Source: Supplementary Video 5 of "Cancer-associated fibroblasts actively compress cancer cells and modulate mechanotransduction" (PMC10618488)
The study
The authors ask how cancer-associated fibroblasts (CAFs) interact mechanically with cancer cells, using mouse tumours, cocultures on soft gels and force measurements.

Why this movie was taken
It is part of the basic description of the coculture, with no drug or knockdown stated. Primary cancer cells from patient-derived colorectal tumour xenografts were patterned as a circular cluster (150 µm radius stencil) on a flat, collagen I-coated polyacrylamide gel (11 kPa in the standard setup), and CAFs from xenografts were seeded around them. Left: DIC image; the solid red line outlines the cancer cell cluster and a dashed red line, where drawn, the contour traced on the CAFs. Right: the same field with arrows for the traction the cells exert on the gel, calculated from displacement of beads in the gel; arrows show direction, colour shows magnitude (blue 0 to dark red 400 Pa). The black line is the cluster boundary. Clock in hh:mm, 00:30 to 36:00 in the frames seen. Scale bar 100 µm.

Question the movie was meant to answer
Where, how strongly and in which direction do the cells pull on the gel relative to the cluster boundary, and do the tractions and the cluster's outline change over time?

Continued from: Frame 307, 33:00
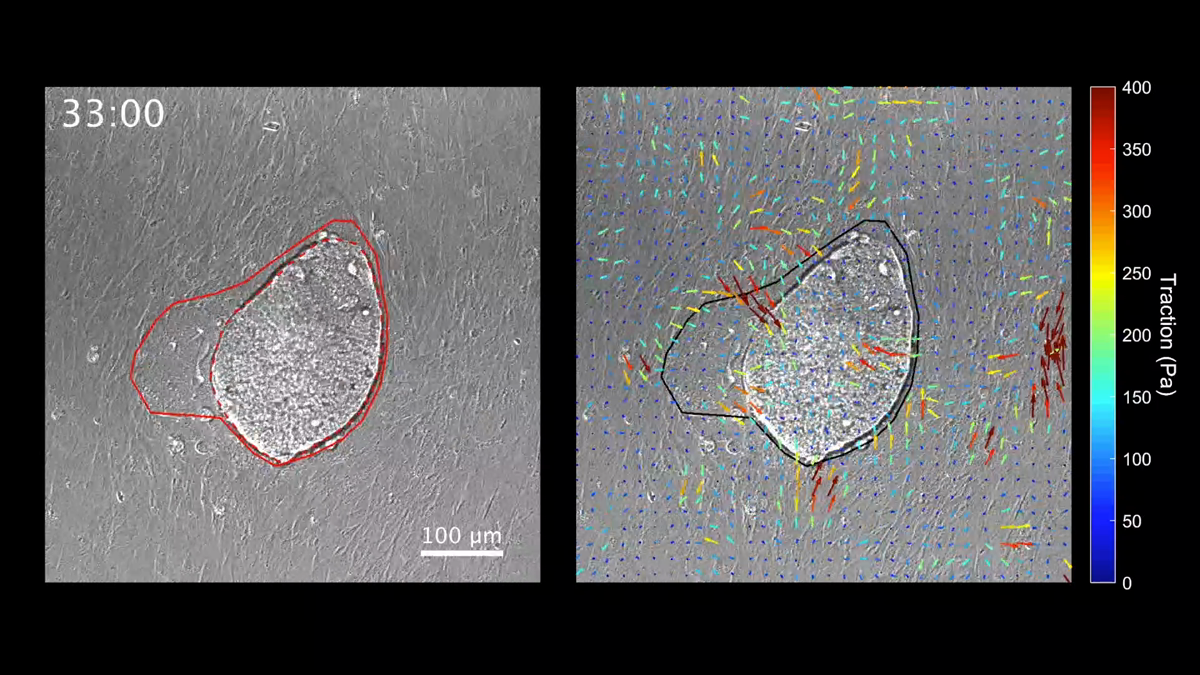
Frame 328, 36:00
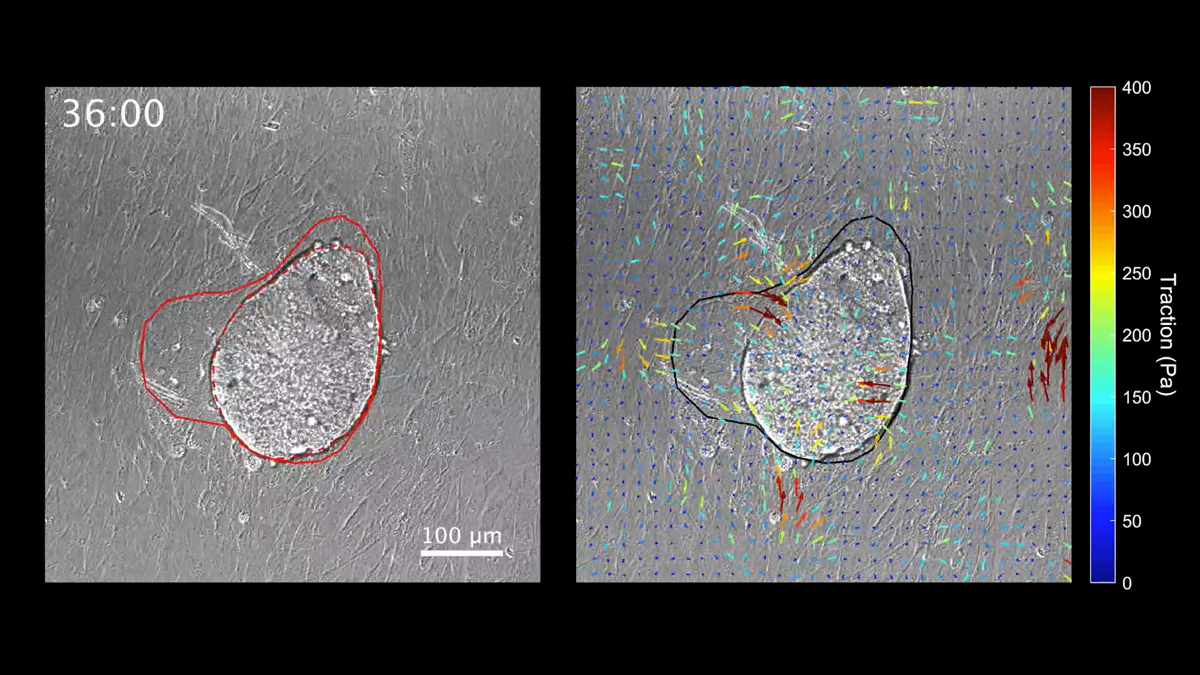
The core has stopped shrinking and the grip on it is easing. The CAF contour stays about 200 µm wide and the area inside it is unchanged within error. Its upper end draws down by only about 6–9 µm, returning to where it lay between 20:00 and 26:00, while the core's centre shifts about 5 µm the same way, so this looks like a small rearrangement rather than renewed constriction. The outer cancer margin does not follow at the top, so a thin skirt of cells probably remains beneath the CAFs. Summed around the border, traction still points inward but falls by roughly a quarter, so a packed core seems to hold its size under less pull on the gel; stiffened cells, or tension carried within the ring, could explain this.

Inward grip stays patchy. The upper-left focus persists near 400 Pa and its arrows swing to a shallower angle, still toward the core; the lower-end pull dips at 34:00 and recovers. On the right, an inward focus sits just outside the edge at 33:30–34:00, fades, and returns inside it by 35:30–36:00, so adhesions are still being renewed on both sides. Moderate inward tractions also line the left lobe's outer edge, from CAFs or the spreading cancer cells. Pull farther out weakens in many places, except at the far right. The bright paired strands seen near the cluster from 34:30 change place between half-hour images and are probably loose fibres drifting above the cells.

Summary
CAFs and cancer cells share one elastic gel. Each pulls through its own adhesions, and CAFs can also press on the cancer cells directly. At 00:30 the CAFs surround a broad, weakly pulling cluster, and tractions along most of its border point outward. By 05:30 the outlined area has fallen by about a quarter, the outward pull has largely faded, and a strong focus gathers gel at the upper edge. Outward and inward pulls then balance until about 10:30. From 09:00 a CAF contour can be traced, mostly inside the cancer margin, suggesting that CAFs overlap the rim. It closes from about 290 by 320 µm to 240 by 280 µm at 15:30 and to 215 µm wide at 20:00, around a granular, rounder core, while the summed border traction turns inward from about 11:00 and grows until about 23:00. The area inside the ring falls by about 40% by 27:00, then stays constant to 36:00, while inward foci shift and renew locally and finally ease. A supracellular CAF ring compressing a core that increasingly resists best explains this sequence, though cancer-cell contraction could contribute.

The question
Largely yes. Strong tractions, often reaching the 400 Pa limit of the scale, sit in patches at the border and among outer CAFs, while most of the interior pulls weakly. Direction reverses: mainly outward in the first hours, balanced around 07:00–10:30, and inward on most sides from about 11:00 to 36:00. The core becomes smaller, smoother and more oval, mostly between 09:00 and 24:00, and the full cancer outline loses about 40% of its area from 00:30 to 36:00, although it includes a spread left lobe and uncertain retracing. The movie does not assign tractions to a cell type, measure compression between cells or, as a single unperturbed field, show that CAFs cause the shrinkage. The study's companion movies support a CAF role: with fibronectin-depleted CAFs, border tractions stay weak and the cluster widens while its control shrinks, and blebbistatin or Y-27632 abolishes most traction and lets the ring relax.

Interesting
First, early shrinkage precedes the ring and its inward pull. Between 00:30 and 05:30 the cluster loses about a quarter of its area while the border pulls mainly outward. CAFs crawling inward over the margin, or cancer cells retracting, could do this without a closed ring. I am confident of the order, less so of the cause. Two-colour imaging of the rim, with and without CAFs, would test it.

Second, the flat left lobe remains beyond the CAF contour from 15:30 to 36:00. In the study's fluorescent coculture, cancer cells also persist outside the ring as a thin layer covered by CAFs, so this lobe is probably such a layer. Whether its cells are protected by adhesion, squeezed out or migrating beneath the ring is speculative. Confocal imaging and cell tracking would distinguish these.

Third, the upper-left focus stays near 400 Pa from 23:00 to 36:00 while other sites fluctuate, and outer tractions weaken by 36:00 except at the far right. One long-lived anchor may hold the ring while tension passes into CAF–CAF links, or outer CAFs may simply have relaxed. The persistence is secure; the explanation is tentative. Labelled CAFs with paxillin and myosin reporters, ring ablation and blocking CAF–CAF adhesion would help.

